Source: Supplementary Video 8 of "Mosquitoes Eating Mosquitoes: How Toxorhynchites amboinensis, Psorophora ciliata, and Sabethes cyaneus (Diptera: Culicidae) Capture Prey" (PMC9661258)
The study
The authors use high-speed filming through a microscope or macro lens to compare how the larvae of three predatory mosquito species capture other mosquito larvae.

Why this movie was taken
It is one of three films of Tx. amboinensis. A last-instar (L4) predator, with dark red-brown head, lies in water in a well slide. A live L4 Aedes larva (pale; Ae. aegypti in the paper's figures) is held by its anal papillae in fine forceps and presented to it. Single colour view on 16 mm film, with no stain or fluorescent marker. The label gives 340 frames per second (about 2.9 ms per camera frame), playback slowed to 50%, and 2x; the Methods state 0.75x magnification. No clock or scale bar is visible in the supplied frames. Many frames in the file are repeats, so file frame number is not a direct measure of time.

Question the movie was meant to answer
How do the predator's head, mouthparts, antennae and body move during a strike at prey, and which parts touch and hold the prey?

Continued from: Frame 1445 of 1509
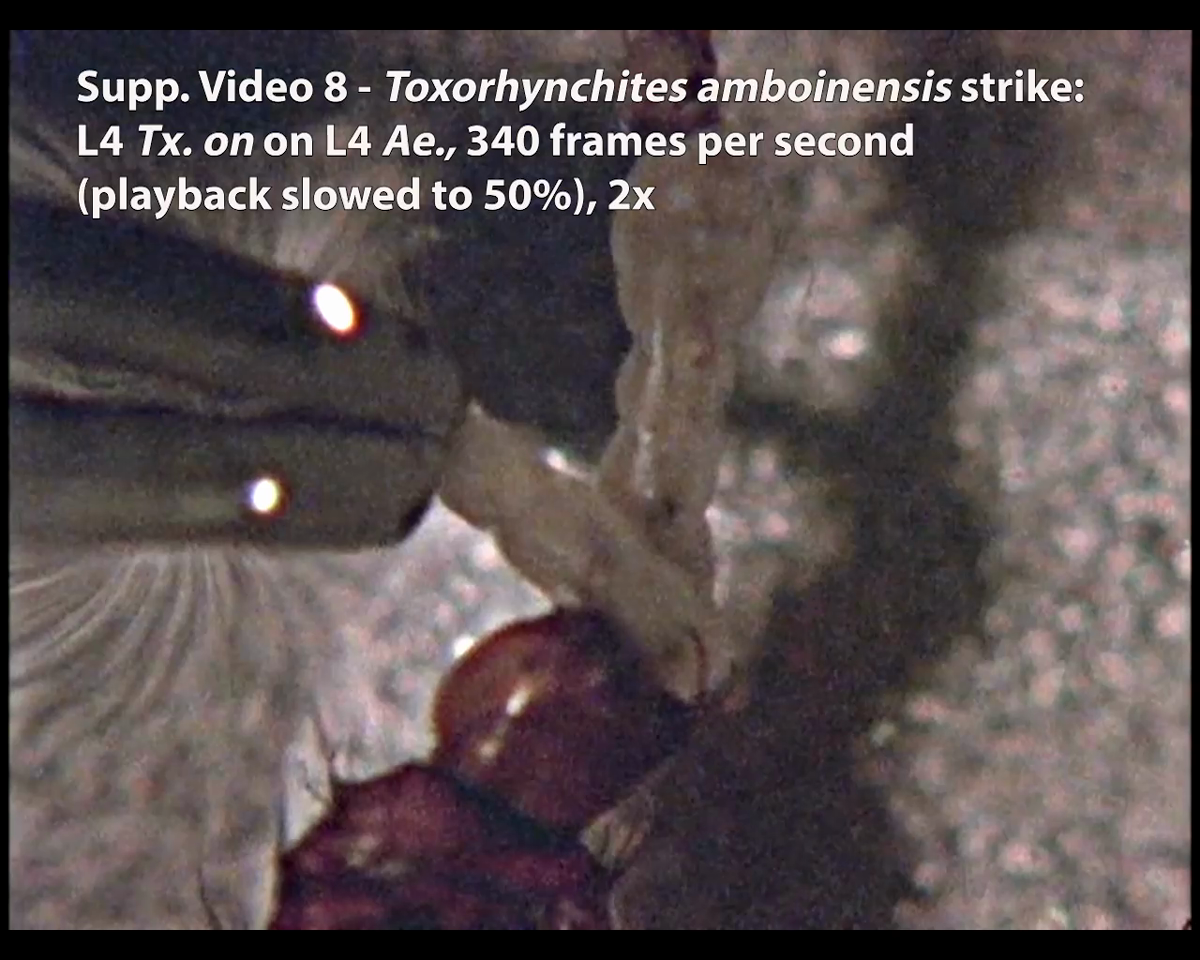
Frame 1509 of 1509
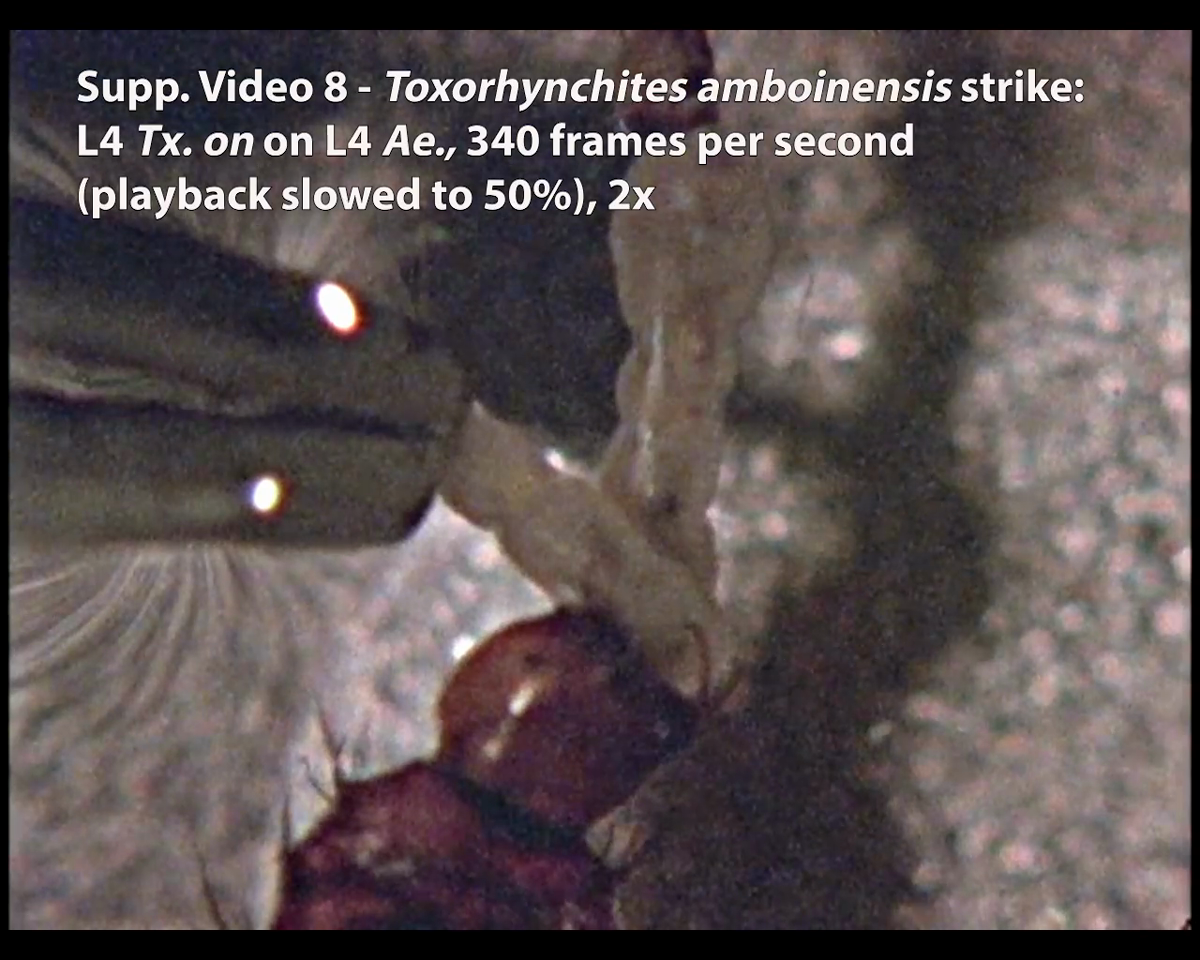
The predator ends the movie still holding its prey, making only a small, slow adjustment around the grip. Its head and thorax edge sideways toward the fold of the Aedes abdomen, by a few hundredths of a head width, while the forceps move less. This shift is therefore unlikely to be only the experimenter's pull passed through the prey. Slight working of the neck or thoracic muscles is probable, though the prey rolling could contribute.

The curved hook stays over the fold but gradually shows more of its length, with a second fine process beside its base. A slight head roll could expose them, as could a small movement of the filaments. Their slender form favours palatal brush filaments over mandibles, which remain hidden.

Across the movie, the brushes spread before the lunge, then apparently close over the abdomen and stay there. This supports a role in both catching and holding, but the jaws' share, piercing and feeding remain unseen. The prey shows no escape thrash.

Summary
The Toxorhynchites larva catches prey by spreading its mouthparts, swinging its head into the prey and clamping on. The pose changes about every 25 file frames. If each pose is one camera frame at 340 per second, first opening to firm contact took roughly 15–18 ms and the whole movie about 0.18 s; this is tentative, because the file's retiming is not documented. The predator stayed poised through frame 145. By 221–241 it had spread paired curved appendages, most likely lateral palatal brushes with bundled filaments, while the thorax drew back from the head and pale neck showed. The head then drew back, the brushes separating into several filaments, and the prey's fold followed. In abrupt steps around 297–329 the head swung into the prey. By 425 the grasping parts had closed and the head had rolled or pitched.

A slower phase followed: through 869 the thorax advanced behind the head, probably through neck and thoracic muscles. From 1061 to 1509 the grip survived a gentle forceps pull, with a hook still across the abdomen. Haemolymph pressure is thought to drive the thrust in this genus, but this movie cannot show pressure. Mandibular biting and feeding stayed hidden.

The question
Partly answered. The sequence is clear: appendages spread (about 190–241), the head withdraws (241–283), swings into the prey (about 290–346), closes and rotates (329–425), then the body gathers behind it (425–1061). Probable palatal brush filaments lie at the prey's edge during the withdrawal, arch onto the abdomen at 297, and leave a curved hook there from 425 to 1509, supporting roles in catching and holding. One or both antennae swing outward around 221–241. Antennal contact before the strike is not shown: the thin process bridging head and prey may be a prey seta or mouthpart bristle. Mandibles and maxillae cannot be separated, so their share of the grip is unresolved. Head and thorax visibly separate as the strike begins (190–241), which fits neck extension but could include head tilt; during the thrust itself the neck is out of view. The paper's two other Toxorhynchites films do show pale neck or a gap between head and thorax at the strike.

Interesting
First, the head withdraws before swinging in (241–283), after the thorax has begun to recede even further. This could be a preparatory countermovement, or recoil of the body as the neck lengthens. The withdrawal is clear; its function is a guess. Side views of the whole body, with pressure recordings over repeated strikes, would test it.

Second, the prey's fold moves with the retreating head, by about 0.3 of a head width between 232 and 283, although the forceps hardly move. The brush filaments may already hook the abdomen and pull, before the lunge. Following water or prey flexing could do the same. Strikes at dead prey, with particles in the water, would separate pulling, suction and prey movement.

Third, the prey's free limb looks plump at first but narrower and ridged from about 580 onward, without a visible escape thrash. Puncture and loss of haemolymph could deflate it, and injury could limit movement. The shape change is fairly clear, but body roll, stretch or muscle contraction could explain it. In a companion film a held prey still swings its front end strongly, so capture does not always stop movement. Dye-filled prey, side views and checks for wounds after release would distinguish these.

